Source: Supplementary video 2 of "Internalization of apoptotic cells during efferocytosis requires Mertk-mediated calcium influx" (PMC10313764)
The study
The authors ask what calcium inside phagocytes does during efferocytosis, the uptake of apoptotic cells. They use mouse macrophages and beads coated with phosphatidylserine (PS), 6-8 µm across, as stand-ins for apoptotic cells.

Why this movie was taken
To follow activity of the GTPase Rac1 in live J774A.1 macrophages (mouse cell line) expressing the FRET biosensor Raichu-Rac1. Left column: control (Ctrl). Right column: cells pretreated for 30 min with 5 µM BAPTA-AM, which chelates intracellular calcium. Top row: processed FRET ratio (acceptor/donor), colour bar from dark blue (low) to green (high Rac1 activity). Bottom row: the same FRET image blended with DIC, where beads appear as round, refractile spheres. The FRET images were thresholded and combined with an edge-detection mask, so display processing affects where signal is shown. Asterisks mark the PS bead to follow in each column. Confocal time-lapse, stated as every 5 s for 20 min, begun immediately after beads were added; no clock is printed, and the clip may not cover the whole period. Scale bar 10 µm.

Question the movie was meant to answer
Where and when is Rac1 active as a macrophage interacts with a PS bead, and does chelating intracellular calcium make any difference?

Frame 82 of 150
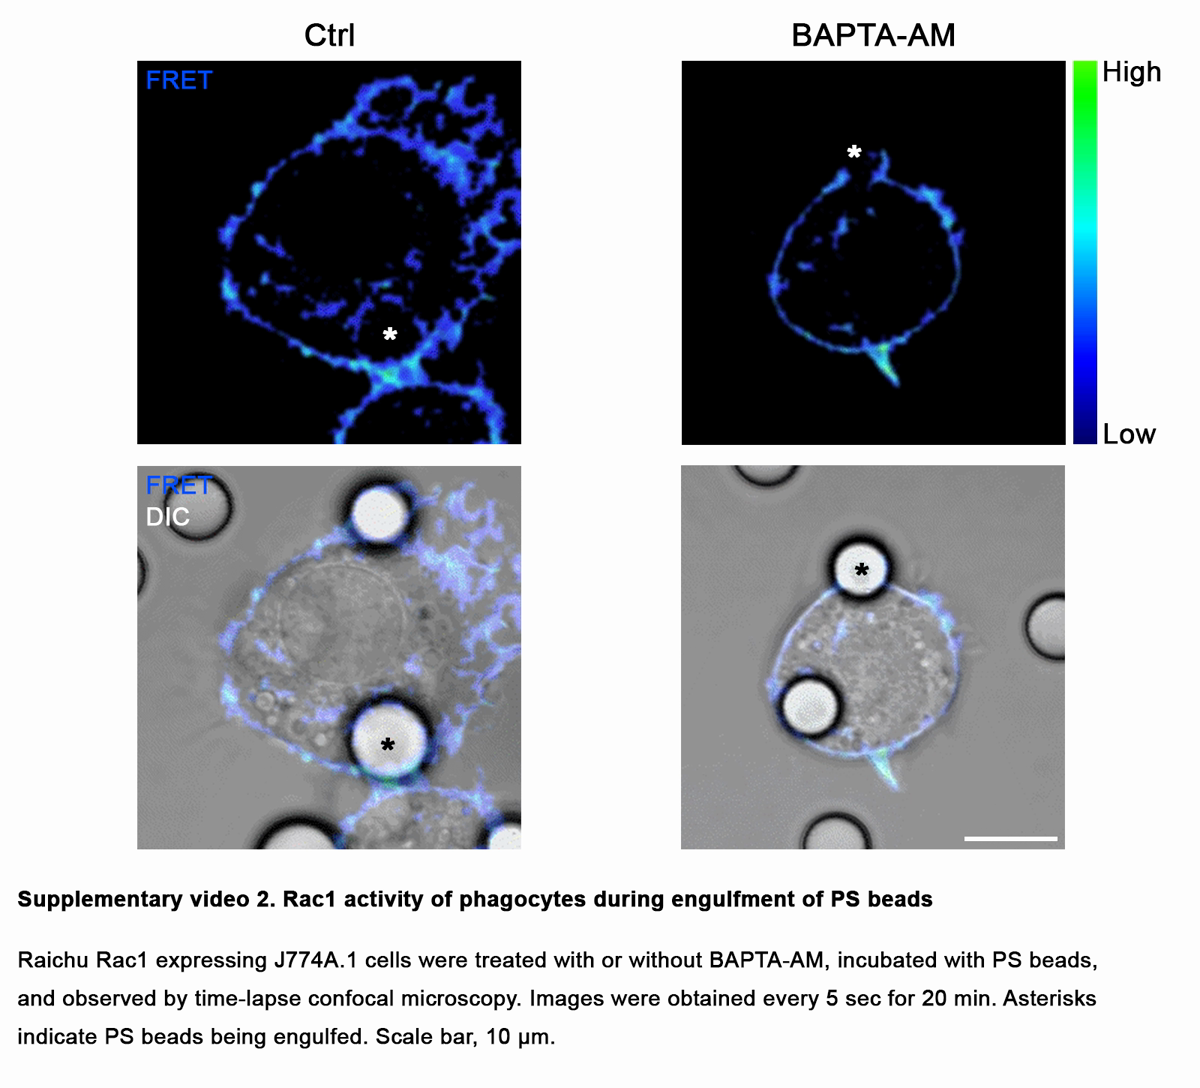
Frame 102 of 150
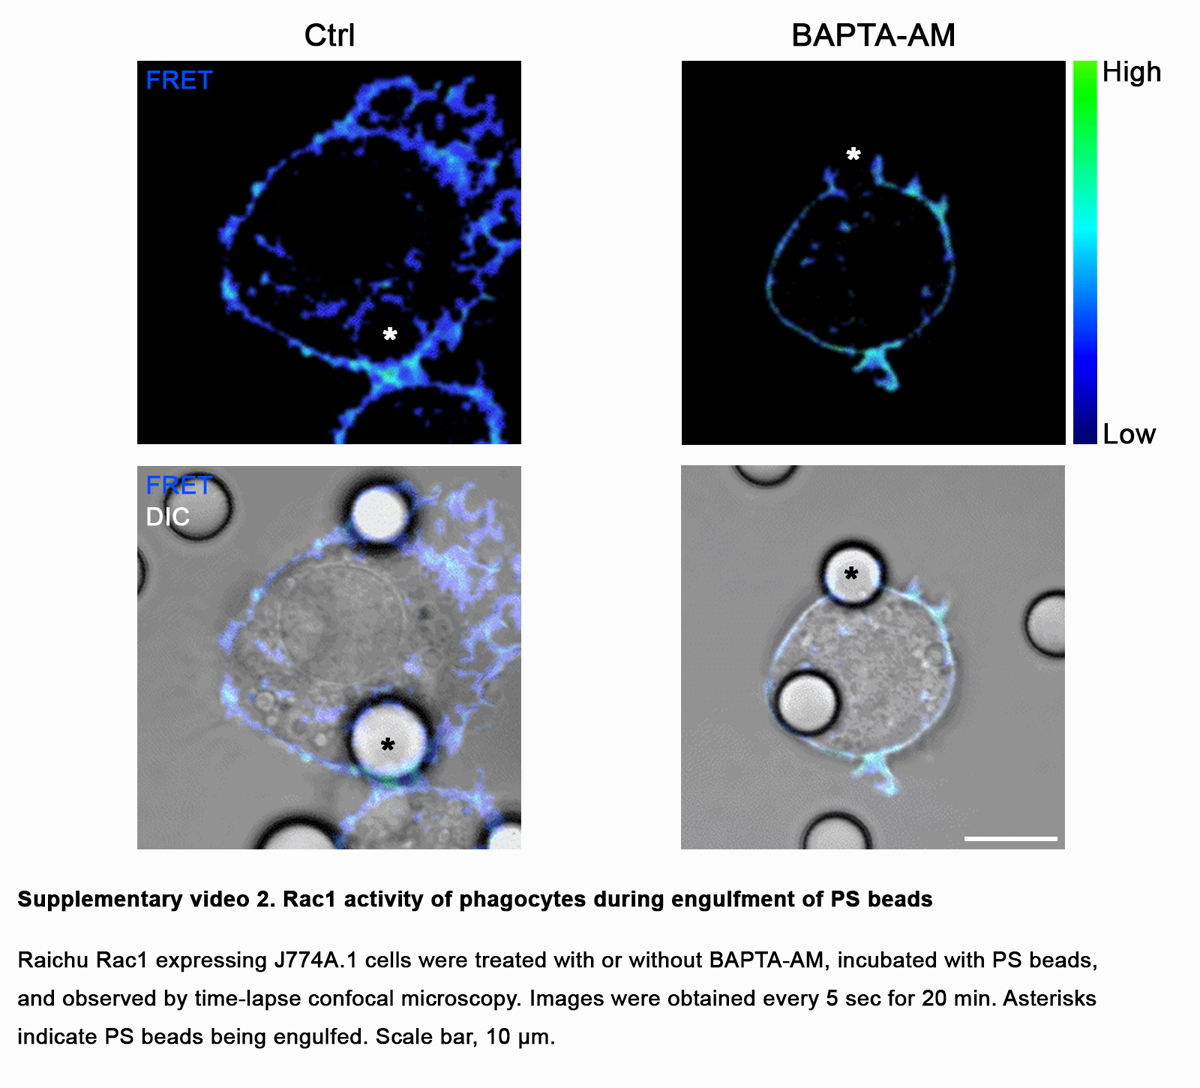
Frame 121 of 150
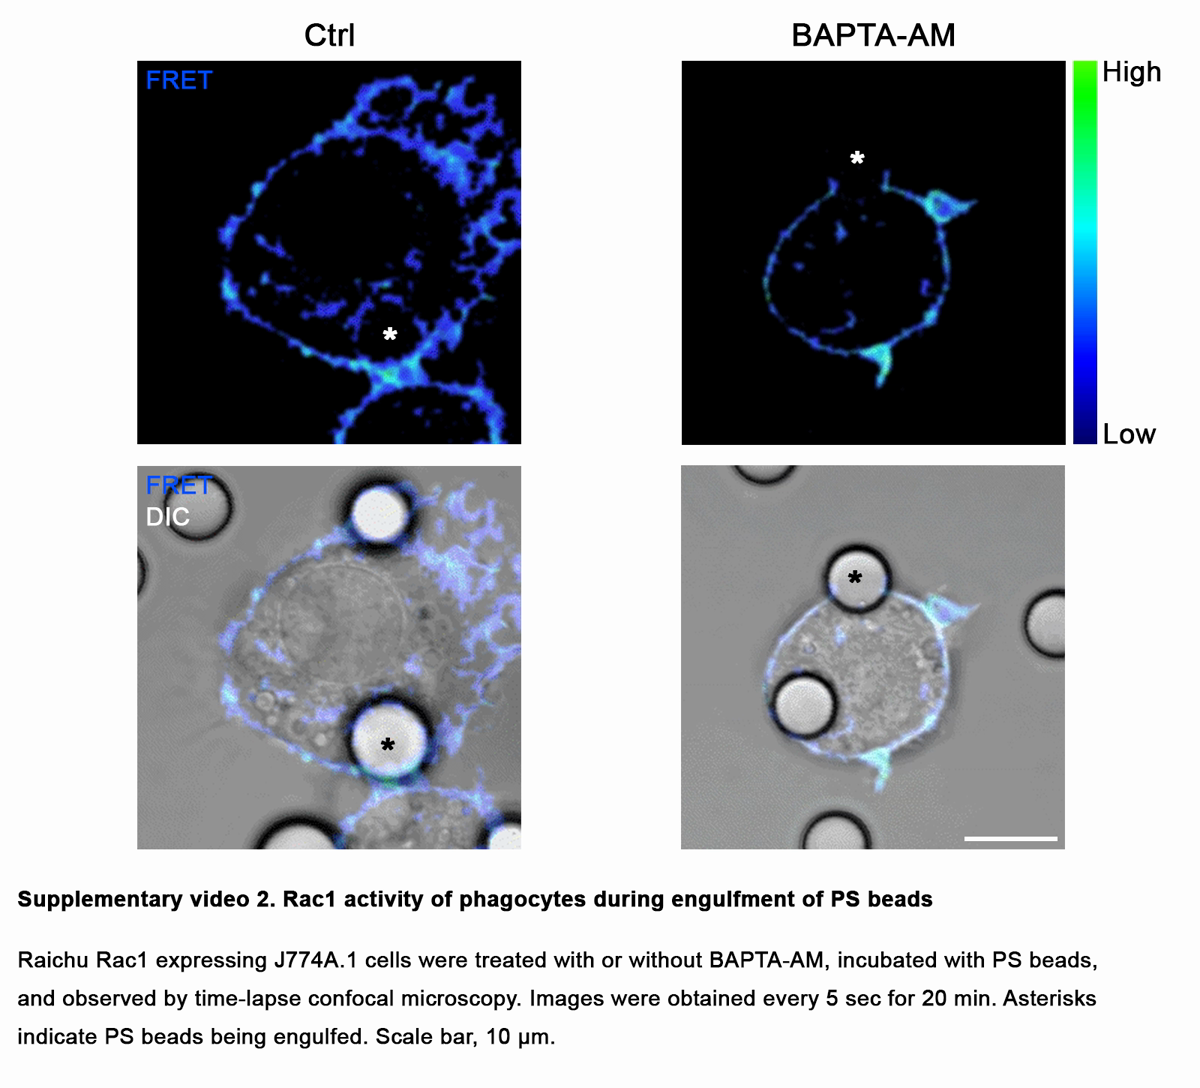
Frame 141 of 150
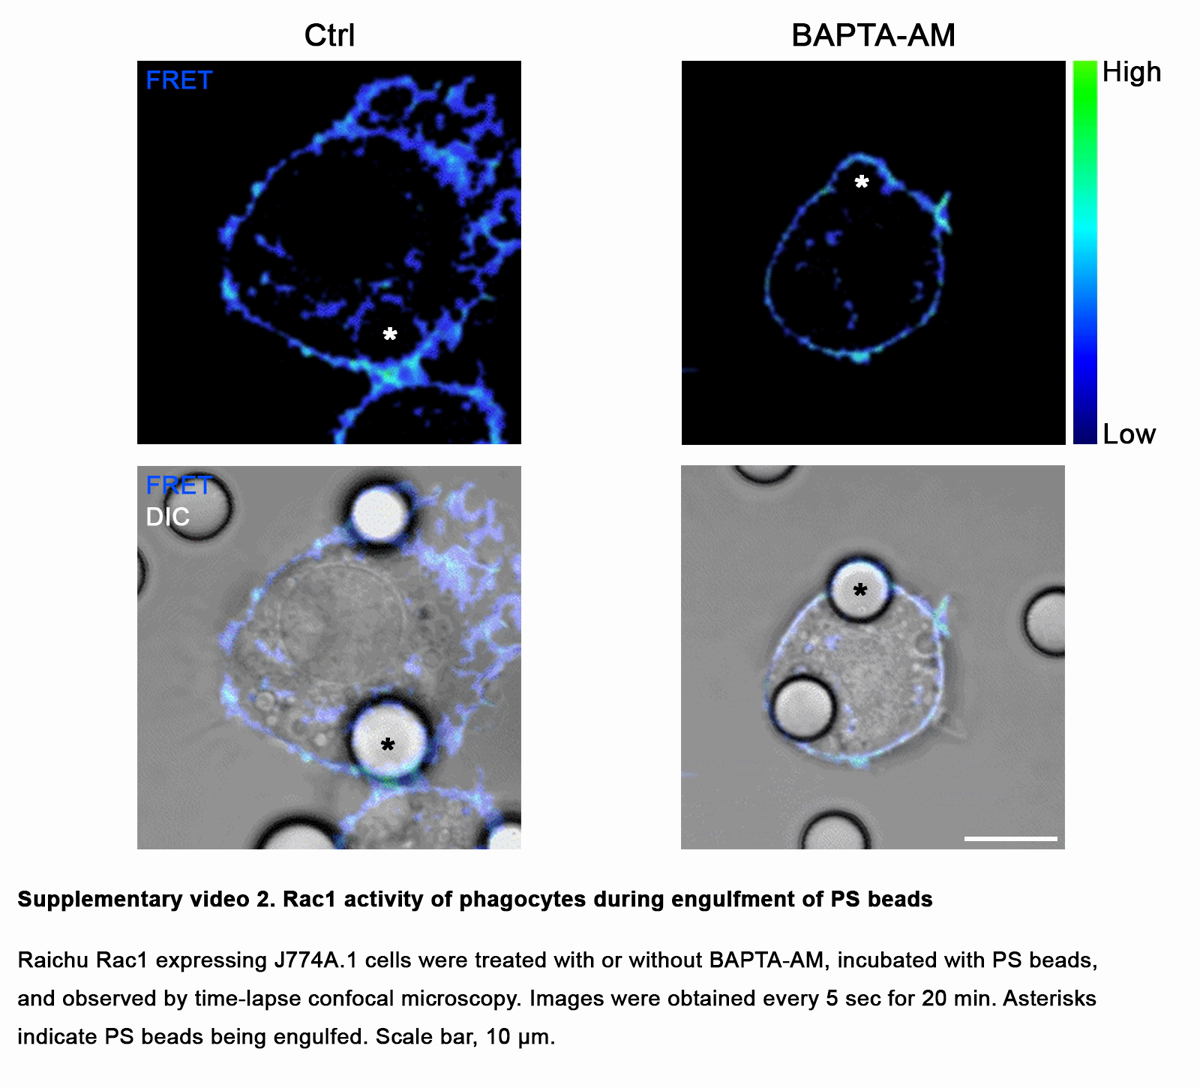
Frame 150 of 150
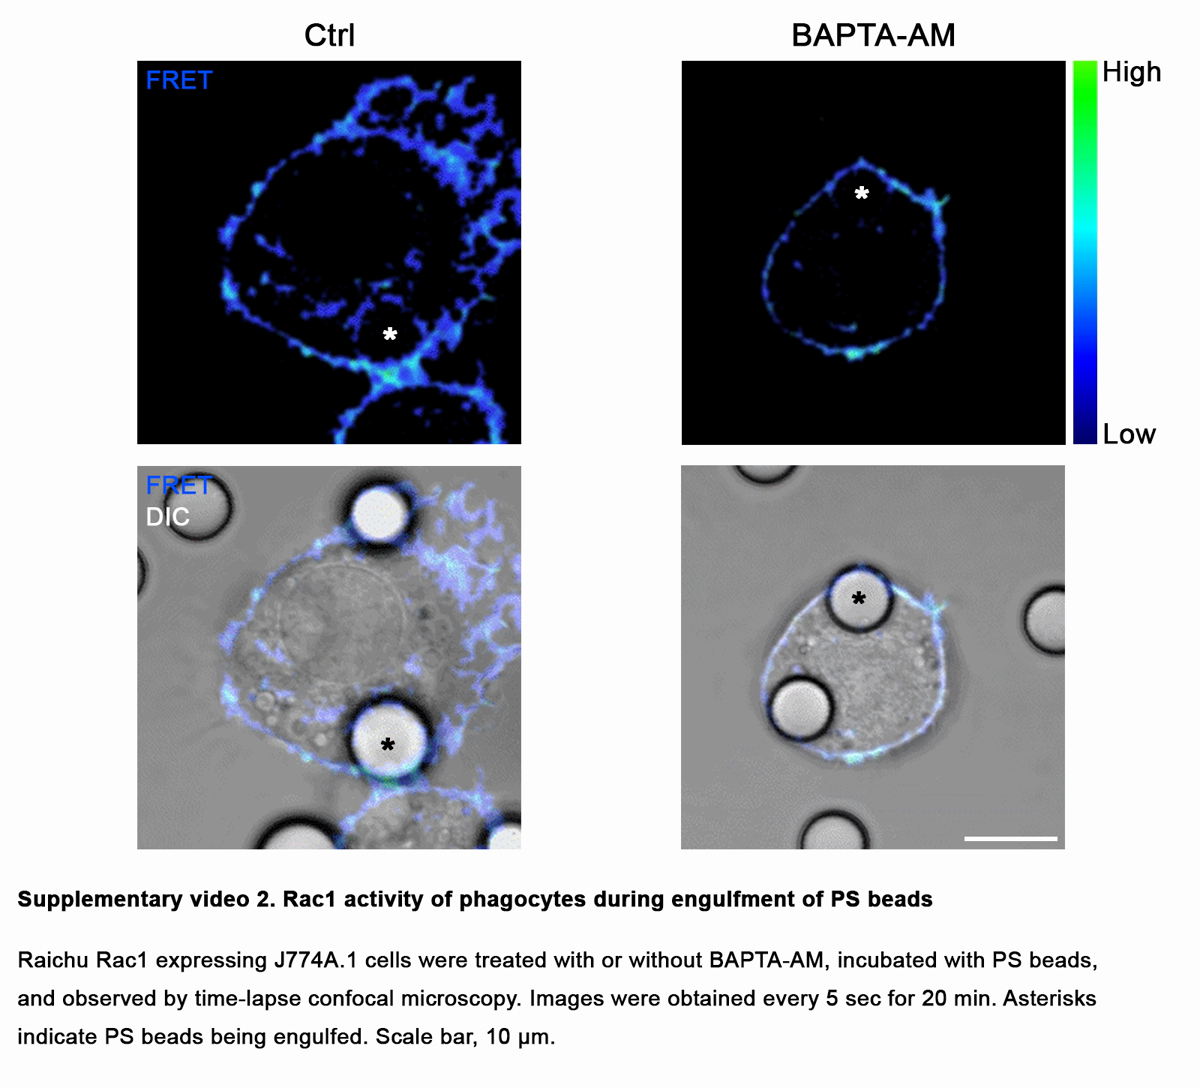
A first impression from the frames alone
The sudden enclosure follows a change in bead height, so part of the delay may be a buried or out-of-plane cup. The marked bead starts blurred, is bright-centred for most of the clip, and from about frame 102 looks grey with a sharp ring, like beads resting on the glass. The arch appears only after that change (about frames 124-128), and DIC already shows a faint membrane outline beyond the bead. Inference: the bead sank relative to the focal plane before enclosure. The cup may have grown out of view or below the display threshold and then been revealed, or the cell may close a cup only once the bead reaches a favourable height on its flank. Either would weaken the reading that chelation stalls the cup and then releases it.

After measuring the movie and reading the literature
Bead settles before enclosure; little cup seen hidden
In one calcium-chelated cell the target bead seems to settle towards the glass before membrane covers it, and transmitted light shows the covering arm only one or two images before the fluorescence display does, so in the imaged plane the display hides little of the delay.

The tests that would settle this, z-stacks and raw donor and acceptor images, cannot be run here. What follows concerns one bead in one BAPTA-treated cell, with one bead from another movie for comparison.

The cell holds the bead between two short membrane arms for most of the clip, then an arch appears over it. The first reader noticed that the bead's appearance changes beforehand and suggested that a cup might have been hidden.

The optical change is real. The bead's centre dims from a saturated 235 to 200 by frame 90 and 181 by frame 115, while the inner edge of its dark ring moves outward. It begins near frames 78-84, earlier than reported. Two of two glass-resting neighbours hardly change, whereas the bead already inside the cell shifts in parallel. Whole-field drift is therefore unlikely; settling of the cell with its two beads is an inference.

The faint DIC outline is real too, and is the most useful clue. No outline passes threshold in frames 66-121, although a weaker streak is visible at about 81-88. At frame 123 a trace appears on one side; at 124 it lies at 130-144 degrees while the FRET arm stops at 100; at 126 the arch crosses the pole. The display thus hides the leading arm for one or two acquisitions, consistent with the threshold and edge mask in Methods. Closure looks like a rapid one-sided sweep in this plane, not the unveiling of a long-standing in-plane cup.

Whether bead height affects closure is undecided. Against it, onset precedes closure by 28-32 acquisitions, centre brightness is flat over the last seven, and the FRET arms did not climb as the bead settled. For it, ring darkness and bead position still drift before closure, and in video 5 the bead's ring shrinks from 29.0 to about 27.5 pixels, with a brighter centre, shortly before an arm covers part of it. That same BAPTA cell, seen with GFP-CAAX, leaves its cup open in the plane for about 56 acquisitions, so a long open cup does not depend on the FRET mask. Coverage there reached only 59%.

Growth above or below the bead remains untested, and the authors say that their confocal cannot efficiently separate extension from closure. Supplementary Fig. 3A shows the same open and closed states. Published work already describes one-sided roll-over in 3D and a bottleneck near half engulfment.

So the observation is confirmed, with an earlier onset; a short display lag is shown; height gating and out-of-plane growth are not excluded. It is a modest caution about one illustrative cell, not evidence against the separately counted delay.

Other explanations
1. In-plane cup long present below FRET threshold: shown for 1-2 acquisitions (frames 123-124) in 1 of 1 closure; as the cause of most of the delay, about 5%. The weak streak at 81-88 is the only earlier hint.
2. Cup grown above or below the plane and later brought into view: untested, about 20% for a material share of the delay. The paper says its confocal cannot efficiently separate extension from closure. Against: an arm is seen advancing in plane from one side.
3. Closure favoured or gated by bead height: about 10%. For: settling comes first here, and a small radius change precedes the arm in video 5, so the order occurs in 2 of 2 measured beads. Against: 28-32 acquisitions separate onset and arch; centre brightness and inner radius are flat over the last seven acquisitions (115-124). The control bead appears ringed by signal by frames 24-30 while bright-centred, but this was only viewed, and two cells touch it. Two beads cannot establish a link.
4. Whole-field focus drift: under 5%; 2 of 2 glass beads steady, sensitivity to small drift uncalibrated.
5. Calcium-dependent closure delay: compatible and supported by the paper's own counts; not tested by this bead.

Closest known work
Nearest: PMC2991294 (opened, passages): confocal stacks measure cup height around beads because cups are irregular, and a mechanical bottleneck near half engulfment is reported. Same: half-cup stall and need for 3D. Differs: FcgR, COS-7, fixed cells, no calcium chelation.
PMC7948798 (opened, passages): real-time 3D imaging; protrusions roll over targets from one side, and slow sinking occurs. Differs: IgG/complement targets, no calcium chelation.
PMC10313764 (source, opened): same cell and delayed enclosure; no bead-height check found.
PMC7603501 (opened, passages): bead cup closure timed every 20 s, delayed by a CRAC channel inhibitor; no bead-height analysis in passages read.
PMC5380344 (opened, passages): Rac1/RhoA FRET during apoptotic-cell uptake; no bead-height issue seen.
Left as new: only the caution for this one illustrative cell, namely settling before enclosure and a FRET display lag of one or two acquisitions.

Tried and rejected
Upper-half-ring tracking of the marked bead lost the bead; only its glass and internal bead values are used. Filling the FRET outline to get cell area failed because the outline is broken, so cell flattening was not measured. The first Cy3 ring fit in video 5 latched onto the asterisk before frame 73 and was redone. Faint FRET traces near the far pole before 124 (0-5%) are probably the asterisk's edge; not proven. A dotted arc at frame 111 is below threshold and treated as fringe or compression. DIC hits after 138 lie at the cell-bead junction. My first draft said bead optics were flat for nine acquisitions and that video 5 had no change before closure; both were too strong and are corrected. Figure timestamps matched to frames only by eye do not fit even 5 s spacing late in the clip, so I count acquisitions.

